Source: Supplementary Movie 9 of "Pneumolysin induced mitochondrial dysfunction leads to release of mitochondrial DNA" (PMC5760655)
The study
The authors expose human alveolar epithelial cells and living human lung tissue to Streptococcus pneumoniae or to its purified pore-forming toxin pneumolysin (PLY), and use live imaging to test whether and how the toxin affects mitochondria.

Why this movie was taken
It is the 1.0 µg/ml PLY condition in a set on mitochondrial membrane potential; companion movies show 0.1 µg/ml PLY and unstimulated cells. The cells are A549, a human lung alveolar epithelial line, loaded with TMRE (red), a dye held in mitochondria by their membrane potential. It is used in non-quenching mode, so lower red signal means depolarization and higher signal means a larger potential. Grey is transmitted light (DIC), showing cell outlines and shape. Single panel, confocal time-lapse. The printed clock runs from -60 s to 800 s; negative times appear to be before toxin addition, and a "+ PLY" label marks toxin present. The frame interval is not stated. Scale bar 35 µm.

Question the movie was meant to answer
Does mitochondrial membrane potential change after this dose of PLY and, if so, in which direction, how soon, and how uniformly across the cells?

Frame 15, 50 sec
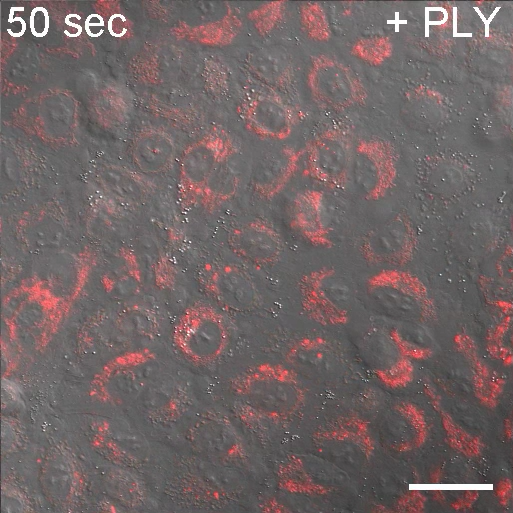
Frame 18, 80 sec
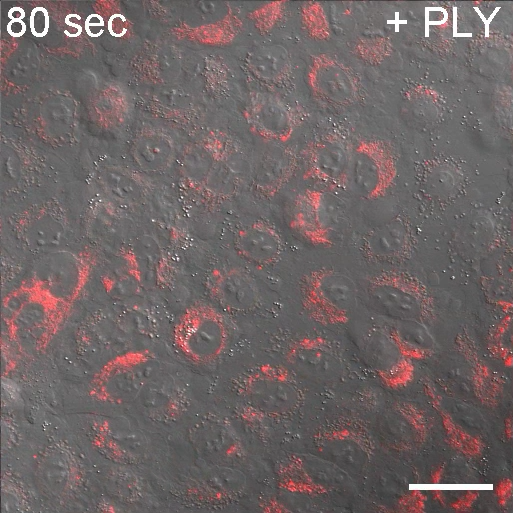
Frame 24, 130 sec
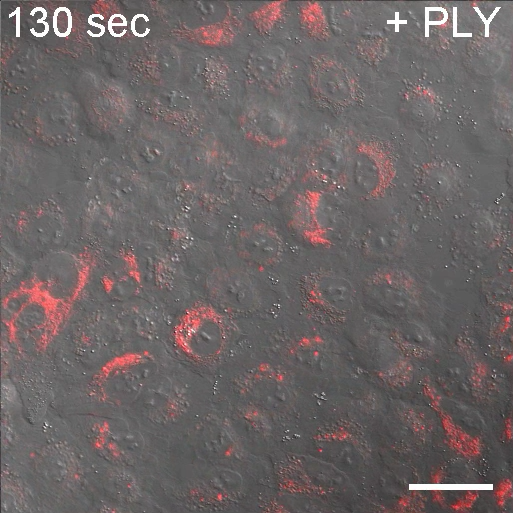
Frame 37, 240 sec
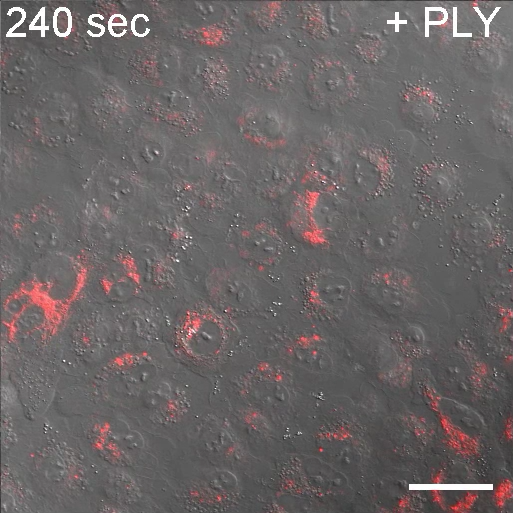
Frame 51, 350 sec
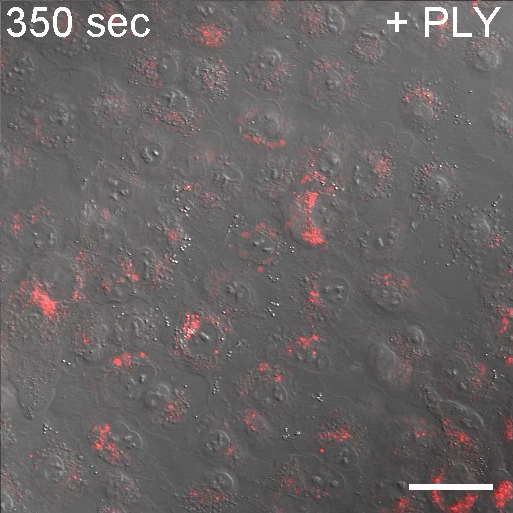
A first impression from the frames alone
Nuclei contract after their own cell's mitochondria fail, with nucleoli turning into bold compact bodies. Seen: large smooth nuclei become smaller and rounder with crisp rims and prominent nucleoli. Late-failing cells keep large smooth nuclei until they fail, then follow. In some cells the contracted nucleus seems to lie within a second outer contour. Inference: a pore-permeabilized cell should tend to swell, so nuclear shrinkage points to calcium- or cation-driven chromatin compaction, ATP loss (known to compact chromatin) or lost cytoskeletal tension. The cell-by-cell ordering makes ATP failure an attractive link.

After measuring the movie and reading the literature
Nuclei shrink in toxin-damaged lung cells
In a movie of lung cells given a high dose of pneumolysin, all 17 nuclei followed ended smaller, by about a quarter in area at the median, and in two of the three cells whose mitochondria failed late the nucleus kept its size until about the time of that failure.

What could not be tested comes first. There is no nuclear label, no 3D volume and no ATP reading in these cells, so the cause of nuclear contraction is open. The cell-by-cell link to mitochondrial failure rests cleanly on two cells.

The shrinkage itself is seen. In Movie 9 all 17 nuclei followed ended smaller: start/end area at least 1.10, median 1.31, against 2 of 12 nuclei in unstimulated cells (median 1.02) and 4 of 12 at 0.1 ug/ml (median 1.06) with the same tracker. Drift and focus do not explain it. I chose nuclei with visible final rims, so this is not the rate for the whole sheet. In Movie 12, at the same dose, only 3 of 8 followed nuclei shrank; the other five kept their size, though they lost mitochondrial calcein, and one of them also lost most MitoTracker signal. Movie 6 shows condensed nuclei by eye, but my segmentation there was mixed and does not count as a measurement.

The order is suggestive. Half-contraction followed TMRE half-loss in 16 of 17 cells, median lag about 100 s. Most cells depolarise early, so a slow process on a common clock would give much the same count. The informative cells are the three late ones: two hold their nuclear size until about their own collapse and then contract, one goes the other way with an ill-defined TMRE time. Without these three the correlation falls from 0.54 to a non-significant 0.34.

The first reader's timing of nucleoli is wrong. In 5 of 5 late cells nuclear contrast was already 1.40-1.54 times baseline at frame 18 with TMRE at 0.93-1.06. Nucleolar sharpening therefore comes before mitochondrial failure in these cells.

The simplest account is condensation during lytic injury: pores admit ions and let out ATP and protein, and heavily damaged cells condense their nuclei. Calcium rises by 30 s, the paper reports falling ATP, and both ATP depletion and divalent cations compact chromatin. Pore load per cell would explain the order as well as ATP would. Rounding without volume loss is not excluded. Apoptosis is unlikely at this speed, and the authors saw no cytochrome c or AIF release.

Fig. 3A and supplementary Fig. 2A show the smaller nuclei without comment; I found no description in the text read. Nuclear pyknosis in necrosis is known. This is a real feature of the movies and a new case of a known kind. A nuclear label with an ATP sensor in the same cells, with calcium removed and with energy loss without pores, would decide.

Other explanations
1) ATP loss from that cell's mitochondrial failure drives compaction. For: 2 of 3 late cells wait for their own collapse; ATP depletion compacts chromatin. Against: 1 of 3 late cells is reversed; rho is not significant without the three; Movie 12 cell (102,225) loses most MitoTracker signal without contracting; pore load would give the same order. 0.15-0.2.
2) Calcium or other divalent cations alone. For: early calcium rise; divalent-cation compaction in permeabilised cells. Against: two late cells hold nuclear size for about 300 s after the usual calcium rise, though calcium was not measured in them. 0.15; may explain the early nucleolar step.
3) Rounding or lifting with unchanged volume as tension is lost. For: elongated nuclei round up; one plane only. Against: a nucleus already round shrinks in Movie 12 (1.63x). 0.2; not excluded.
4) Classical apoptosis. Against: minutes; no cytochrome c or AIF release in supplementary Fig. 2. For: caspase-sensor signal rises (Fig. 3C), which may instead be dye meeting DNA (inference). <0.05.
5) Focus, drift, tracking or choice of nuclei. Controls near 1.02 argue against bias in tracking; choice of visible rims does inflate the rate. As the whole explanation 0.05.

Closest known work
Nearest opened: PMC3694102 (passages): HeLa, ATP depletion compacts chromatin; divalent cations compact chromatin in permeabilised cells. Same candidate mechanism; no pore toxin and, in the passages read, no timing against membrane potential. PMC4284736 (opened, passages): photodynamic necrosis with nuclear pyknosis in HeLa; same end state, other trigger. Openings only, not read: PMC4635527 (ischaemia compacts chromatin), PMC3660451 (pyknotic necrosis), PMC3210454 (pneumolysin and astrocyte shape). Left as new: only the minute-scale time course under pneumolysin and the split between early nucleolar sharpening and later contraction; not found in nine title/abstract searches of open papers, which is a weak negative.

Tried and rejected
Movie 6 green-signal segmentation: of 21 seeds many failed the shape test; some areas fall (138,110: 710 to 405; 87,50: 907 to 418; 212,233: 470 to 314), others rise (255,140: 556 to 982; 218,110: 684 to 999; 168,142: 499 to 769). Mixed, so not used as a measurement. First DIC montage partly missed nuclei. Movie 12 (27,65) tracking fails before f24. Movie 10 nucleolar contrast falls to 0.87-0.89 at f12-24, then 1.12-1.25; a focus change may contribute and TMRE in those cells was not measured, so modest evidence. (335,290) area is non-monotonic (1.20, 1.11, 1.20, then 1.0). Peak/end ratio dropped as the main measure because it inflates shrinkage. Red saturation not tested. Fig. 3 was opened in the same batch as the first pixel checks, so the work was not blind to it.

